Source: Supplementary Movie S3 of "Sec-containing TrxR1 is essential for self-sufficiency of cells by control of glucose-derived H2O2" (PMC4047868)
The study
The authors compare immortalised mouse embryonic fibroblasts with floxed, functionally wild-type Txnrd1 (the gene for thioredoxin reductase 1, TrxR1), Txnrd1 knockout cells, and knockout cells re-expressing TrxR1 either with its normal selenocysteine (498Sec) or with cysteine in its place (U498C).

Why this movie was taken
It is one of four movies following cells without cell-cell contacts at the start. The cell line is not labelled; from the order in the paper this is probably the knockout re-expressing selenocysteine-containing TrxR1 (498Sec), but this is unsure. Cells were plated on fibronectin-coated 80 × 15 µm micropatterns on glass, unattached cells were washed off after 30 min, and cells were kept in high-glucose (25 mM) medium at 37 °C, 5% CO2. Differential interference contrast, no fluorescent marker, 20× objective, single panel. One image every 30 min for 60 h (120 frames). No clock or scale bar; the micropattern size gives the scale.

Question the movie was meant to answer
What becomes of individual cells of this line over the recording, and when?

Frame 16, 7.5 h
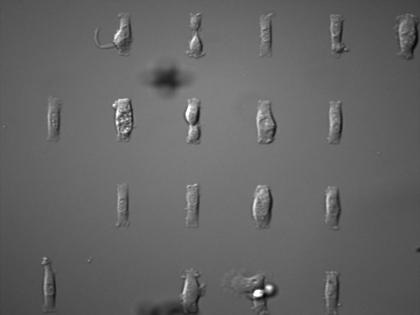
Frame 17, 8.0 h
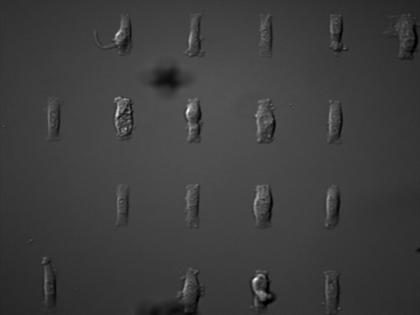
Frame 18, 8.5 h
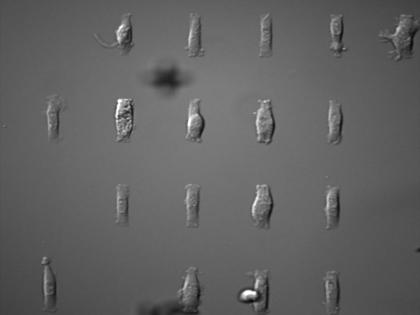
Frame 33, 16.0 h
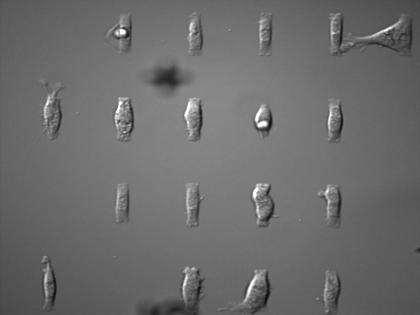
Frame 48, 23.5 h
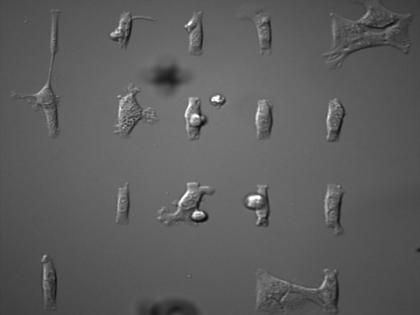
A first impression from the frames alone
A strip that gained two daughter bodies at 7.5 h seems to hold only one cell at its next mitosis, 31.5 h later. Frames: the cell is a smooth ball at 6.5 h and two bodies with a narrow neck at 7.5 h. By 8.0 h it is one continuous body with no visible border. A small refractile lobe clings to the top of the strip from about 18.5 h and has gone by 35.5 h. At 39.0 h the strip carries a single smooth oval, with no second spread cell visible. Inference: either cytokinesis regressed and left one binucleate or tetraploid cell, or one daughter died as the clinging lobe and was shed or engulfed. This matters because counting each rounding-and-splitting event as a finished division could overstate growth. Loss of one daughter, or cytokinesis failure, would be a line-specific defect that 'alive or dead' scoring misses.

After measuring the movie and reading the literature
One of two daughter cells dies beside its sister
A fibroblast on a narrow adhesive strip divided into two, but one daughter very probably rounded up, bubbled for about ten hours and collapsed beside its sister, so only one cell was left to divide again a day and a half after the first division.

What cannot be tested comes first: this movie has no nuclear or membrane marker, so nobody can count nuclei or prove that the two bodies are sisters. Within that limit, one daughter very probably died; this is one strip and one lineage.

The cell is a ball at 6.5 h and two bodies with a thin neck at 7.5 h. For seven hours the strip then looks filled by one cell. That means little. Other strips that visibly hold two cells look the same, and in S1 a pair born at 3 h looks like one from about 5 h until, at 21 h, one cell divides while its partner stays spread. From 16 h a discrete body is visible. It becomes refractile, blebs, re-spreads twice as a spindle, and at 28.5 h turns into a granular ghost that shrinks on its neighbour's edge. At 39.0 h a single oval rounds on an otherwise empty strip and splits into two equal bodies.

Two measurements do not help my reading. The oval is 1.5-1.8 times the first ball, as failed division might give; other balls span the same range, so size leaves the question open. The brightness trace at the collapse is noisy and includes the sister; the pictures carry that step. The line across the strip at 26-37 h is not proof of a second cell, since a strip left with one cell shows it too.

How often does it happen? In S3, 3 of 5 followed divisions had a detached body later, on 2 of 4 strips, and two of the three belong to this lineage. The fifth strip of the third row was hard to score. In S1 it was 0 of 6, mostly with shorter follow-up, and S1 has bright clinging bodies I did not follow. S2 and S4 showed no clear division in the sampled strips. These counts do not support a line-specific defect, and the cause is untested.

The paper plots mitotic entry and death of single cells. For 498Sec the curves sum above 100%, so some cells probably count in both (inference). Sister fates are not mentioned in the passages read, and Figures 6 and 7 do not show strips. The nearest opened work follows sister pairs in micro-trenches under drug and finds correlated fates. What remains is one discordant pair without drug, an ordinary event and a caution that mitotic entry is not net growth.

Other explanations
1. Cytokinesis regression, binucleate or tetraploid cell: about 7%. For: no border after 8 h, larger ball at 39 h. Against: separate cell-like body at 16 h; ball within the size range of others; two equal products. Not excluded without nuclei.
2. Large bleb or fragment of a single cell: about 4%. Against: re-spreads as a spindle at 20.5 and 24 h and collapses as a unit.
3. Two live cells up to 39 h, given the transverse line at 26-37 h: about 3%. Against: similar lines on S3 r2c1 at 50.5-57 h after one cell left; strip empty around the 39 h ball.
4. Immigrant: about 1%. None seen reaching the strip, though immigration occurs on S3 r2c1 at 14.5 h.

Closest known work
Nearest opened: PMC6303304 (passages): leukaemia cells in micro-trenches, both daughters followed through division and drug-induced death; sister times correlated. Same: confined sister pairs, death timing. Differs: non-adherent cells, drug, and daughters tending to behave alike. PMC6299096 (passages): colon cancer lineages with cisplatin, sister pairs scored concordant or discordant, mostly similar.
PMC4047868 (source, passages and Figs 5-7): same strips, scores mitosis and death of single cells.
PMC8759655 (passages): Dictyostelium division in confined areas; no daughter loss in the passages. PMC5528263 (passage): dying cells complicate micropattern mitosis analysis.
Not opened, listing only: PMC3382600 (confinement and asymmetric division), PMC6796833 (engulfment by nonprofessional phagocytes).
Left as new: only this instance, a discordant pair of undrugged MEFs on a one-cell strip.

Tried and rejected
Ball detection gave nothing at first, replaced. At threshold 8% one ball merged with its surroundings (687 px), discarded. Ball volume as a ploidy test: undecided, and its direction is against me. Lobe contrast trace: too noisy. Transverse line as a border: not upheld. S3 r2c1 death at 25-28 h: not counted, a cell had migrated in. S3 r3c5: counted as no loss, but scoring is uncertain, since a ball collapses there after 33.5 h following a second rounding at 31 h and contact with other cells. S3 r2c1 division at 48 h: no death seen, one daughter left. My first report gave 0 of 3 for S1; more strips make it 0 of 6. A line comparison was dropped: unequal follow-up, unlabelled lines, dependent events. Literature searches found no direct match.

